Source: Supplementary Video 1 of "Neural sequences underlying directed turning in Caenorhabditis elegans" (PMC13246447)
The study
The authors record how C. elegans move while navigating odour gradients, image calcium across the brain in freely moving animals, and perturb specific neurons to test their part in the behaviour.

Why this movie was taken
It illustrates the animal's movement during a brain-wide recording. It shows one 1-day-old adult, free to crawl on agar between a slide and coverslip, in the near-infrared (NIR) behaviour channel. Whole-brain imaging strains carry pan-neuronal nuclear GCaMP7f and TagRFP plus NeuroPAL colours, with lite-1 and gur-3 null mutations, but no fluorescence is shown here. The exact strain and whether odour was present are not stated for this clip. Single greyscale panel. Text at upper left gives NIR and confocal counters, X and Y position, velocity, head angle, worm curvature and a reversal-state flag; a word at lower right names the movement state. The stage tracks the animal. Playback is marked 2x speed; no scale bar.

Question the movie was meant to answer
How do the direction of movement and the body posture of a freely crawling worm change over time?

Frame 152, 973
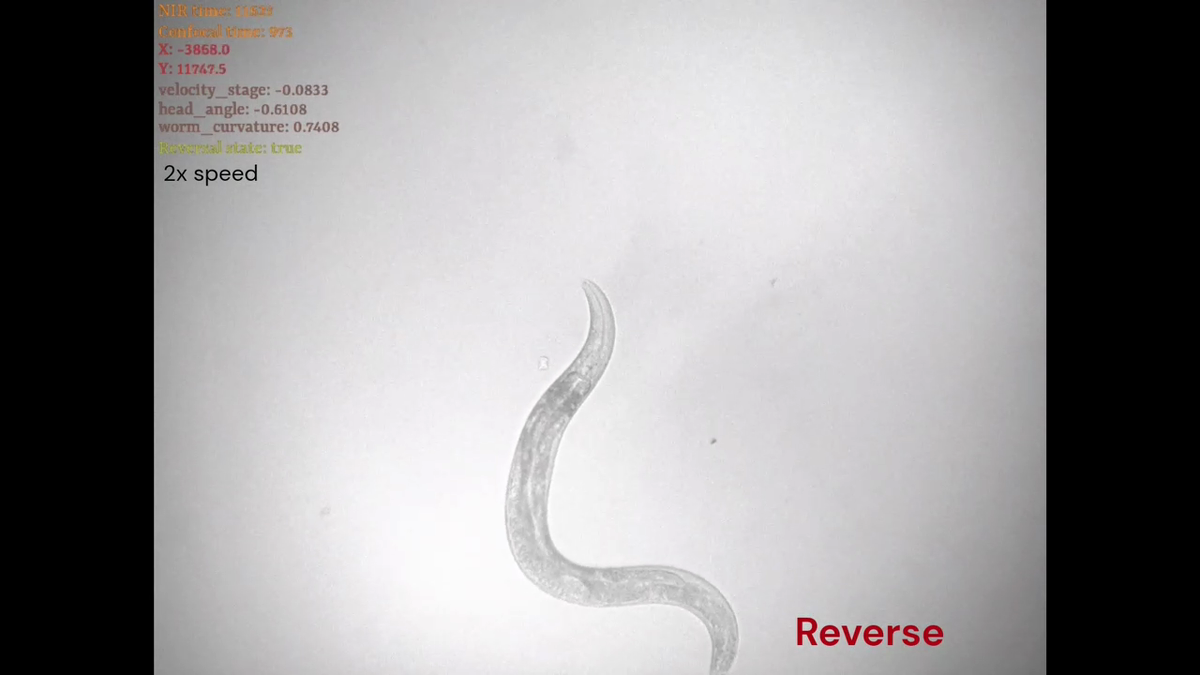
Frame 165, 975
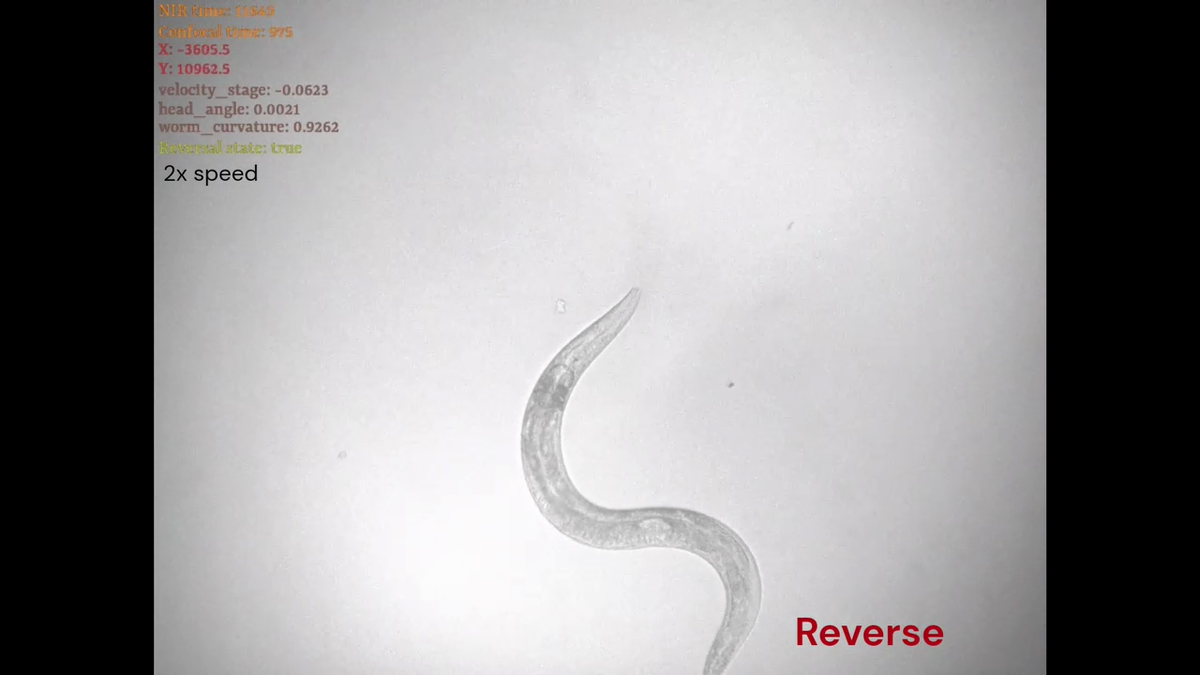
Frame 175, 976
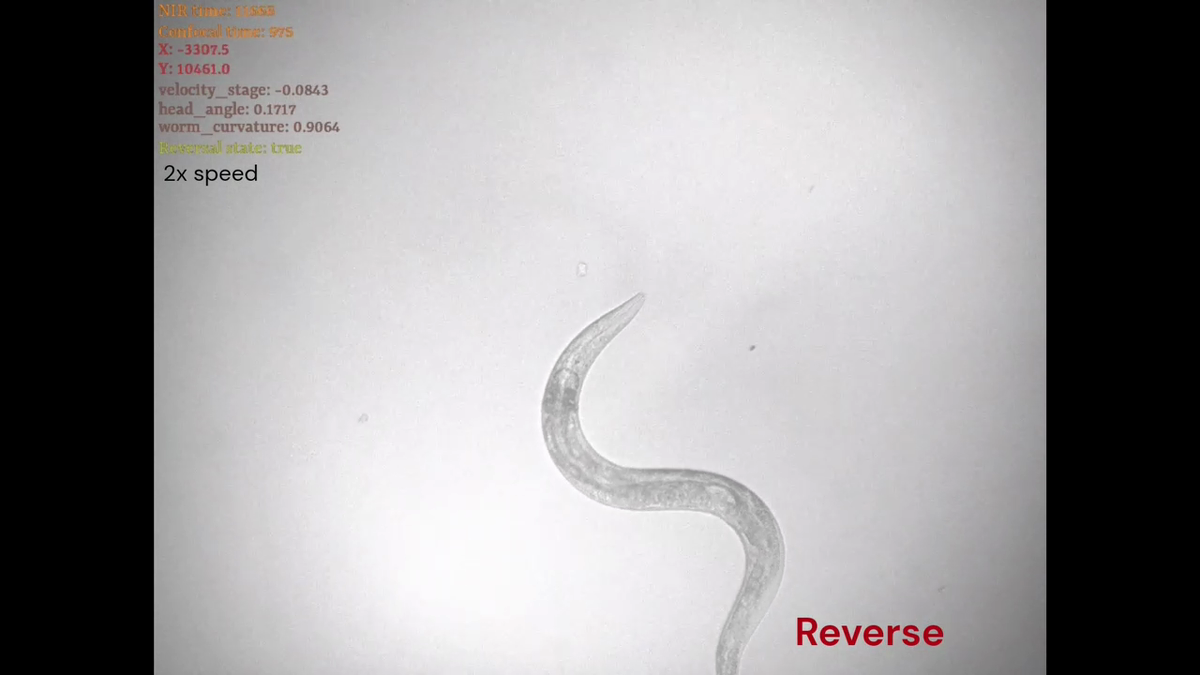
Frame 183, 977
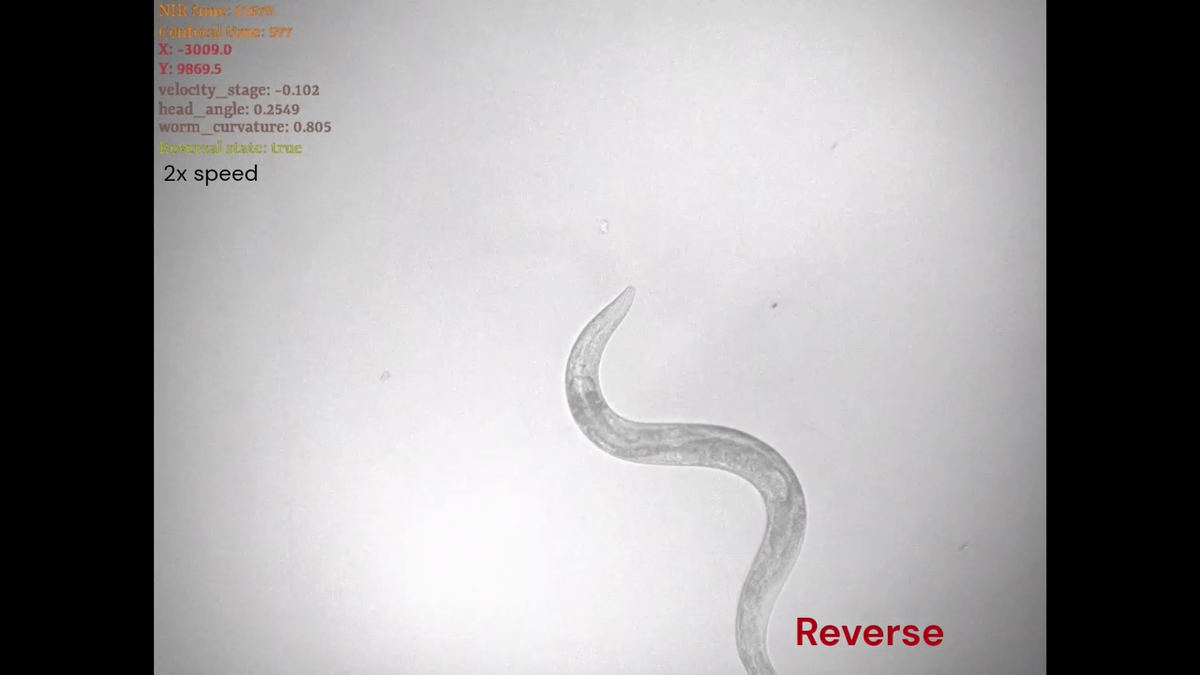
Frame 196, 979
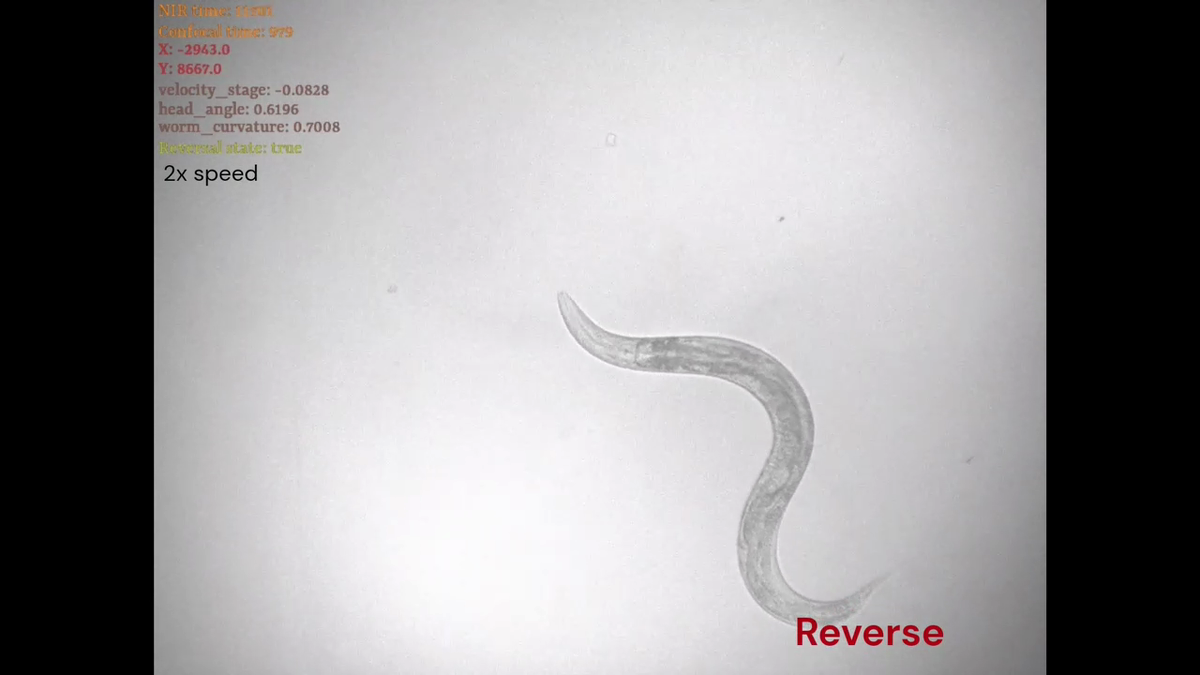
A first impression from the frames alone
A possible turn opportunity passed over on one side, then taken half a head cycle later on the other. Seen: around frames 151-175 backing slows (0.083 to 0.057), the head leaves its old track toward the positive side and front curvature reaches 0.93. Backing then recovers to 0.114. Half a head cycle later the same combination returns with opposite sign: slowing (0.059, 0.039, 0.007), head leaving its track and curvature of 0.92 at frame 226. This time it becomes the deep turn. The sampled head extremes fall near frames 126 (+), 151 (-), 196 (+) and about 238 (-), so the turning curl arrives roughly where the next half-cycle was due. Inference: the turn may be an enlarged half-cycle of a head rhythm that persists during backing. Its direction would then be set by which half-cycle coincides with the end of backward drive, and the first episode could be an aborted or vetoed turn. A repeated geometric effect of the backward wave, with no decision involved, could also explain it.

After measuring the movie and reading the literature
Backing worm's "missed turn" is mostly path retracing
In one recorded backing episode, a worm that seemed to begin a turn, abandon it and then turn the other way was, the first time, mostly sliding its head back along its old track; only the second head swing clearly left that track and became the turn.

First, the limits: this is one worm, one reversal and one turn, with no other movie. Whether reversal end is tied to head phase, or whether a turn was vetoed, could not be tested.

When C. elegans backs up on agar, bends travel from tail to head and the body slides back along its old groove. Did this worm begin a turn near frames 151-175, give it up, and turn to the other side half a head cycle later?

The overlay numbers are quoted correctly: backing slows, recovers to 0.114, then fades, and curvature is about 0.92 both times. But the two values describe different postures. The readout follows bending over the anterior ~380 px (r=0.99), not the front. At frame 165 the first 120 px is almost straight (-0.10 rad) and the bend is in mid-body; at 221 the head and neck carry it (-0.87 and -1.18 rad).

I put centrelines into agar coordinates, checked against debris, and asked how much head bend retracing predicts. In 130-192 the head follows the old track (r=0.84-0.86 at three head scales). Allowing no lead, the first episode leaves a mean of 0.09-0.25 rad unexplained and the second 0.35-0.80; the first is smaller at 3 of 3 scales. The kymograph shows the positive bend starting far back and reaching the neck near 195.

Some results point the other way. The head unbends early near 157-167, with residuals up to 0.54 rad at the longest scale. Nose offsets grow over three half-cycles (20, 32, 44 px), and speed dips deepen (0.076, 0.063, 0.045), so the first episode is intermediate on both. The 4-6 frame head lead was fitted on the same window and is absent at the shortest scale. So the first swing is mostly, not wholly, passive; its cause is untested.

The second episode does leave the track, from between frames 199 and 223 depending on settings, before backing ends near 229.

The turn follows as the next alternate swing, but half-cycles lengthen (16, 30, 47 frames). The source paper already plots head oscillation running into an enlarged post-reversal swing (Fig. 2b), though aligned to head-curvature crossings, and notes path retracing (Extended Data Fig. 8). A phase-only rule for turn side fits poorly with the ventral bias and near-chance decoding from head curvature. Figs 3-7 were not opened.

Verdict: the numbers are right; the missed turn is mostly retracing plus a near-whole-body number read as local.

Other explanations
These are not all mutually exclusive.

1. Aborted or vetoed turn at 151-175 (about 10%). For: slowing, a nose offset of up to 32 px, and the residual near 157-167. Against: the head is nearly straight, the high curvature is mid-body, and offsets and dips occur in the other half-cycles too (3 of 3). Without calcium it is not excluded.

2. The turn is an enlarged half-cycle of a continuing head rhythm (about 60% as a description). For: alternation is kept, and paper Fig. 2b shows the same on average. Against it being informative: a turn after a positive bend must begin by going negative, half-cycles lengthen (16, 30, 47 frames), and Fig. 2b is itself aligned to head-curvature crossings.

3. Head phase at the end of backward drive alone sets turn side (about 10%; untestable with 1 turn). Against: the paper has 462-554 ventral and 99-150 dorsal turns, and head curvature alone decodes side at about chance. The decoded pieces were 2.4 s segments from the reversal, so phase at the very end is not fully excluded.

4. Stage-registration artefact (under 5%). Debris agrees with the readout, and a 3% scale change alters little.

5. Measurement noise: unlikely for the turn departure (under 5%); possible for the short residual at 157-167.

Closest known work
Nearest: PMC13246447 (source, opened). Same: head rhythm through the reversal into the turn, and path retracing. Left over: a per-event comparison of head bend with retracing, here for 1 reversal.

PMC5030097 (Broekmans 2016, passages opened): coiled turns are a body wave plus a head-curvature pulse, begun by a head swing. Similar to what is seen from frame 200. Failed turns were not seen in the passages.

PMC7014571 (Kaplan 2020, passages opened): reversal bends travel tail-to-head with no head-casts; SMD is tied to reversal end and post-reversal turns. Fits the first episode being a body wave.

PMC7338056 (Wang 2020, passages opened): turning neurons help end reversals by feedback inhibition. No head-phase rule seen.

PMC3614513 (Donnelly 2013, passages opened): the omega turn starts with a steep ventral head bend as forward movement resumes. Here, in 1 turn, the head leaves the track about 0.5-2.5 s earlier, while still backing.

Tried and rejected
First debris tracking locked onto fixed camera dust and was discarded. First segmentation lost the faint head and was replaced. One script failed on a missing frame and was rerun. I tested whether worm_curvature is a front measure (it is not), three head scales, lags of 0, 4 and 6 frames, and stage scale changed by 3%. Results against my reading: the 4-6 frame lead is absent at 36 px (best 1 frame); at 68 px without lead the baseline SD is 0.29; residuals of about +0.4 to +0.6 rad at 119-127, just after backing starts, rest on few reference frames (5-9 at 121-125) and are unexplained. Could not be run: tests over many reversals, odour direction, calcium, and which side is ventral.

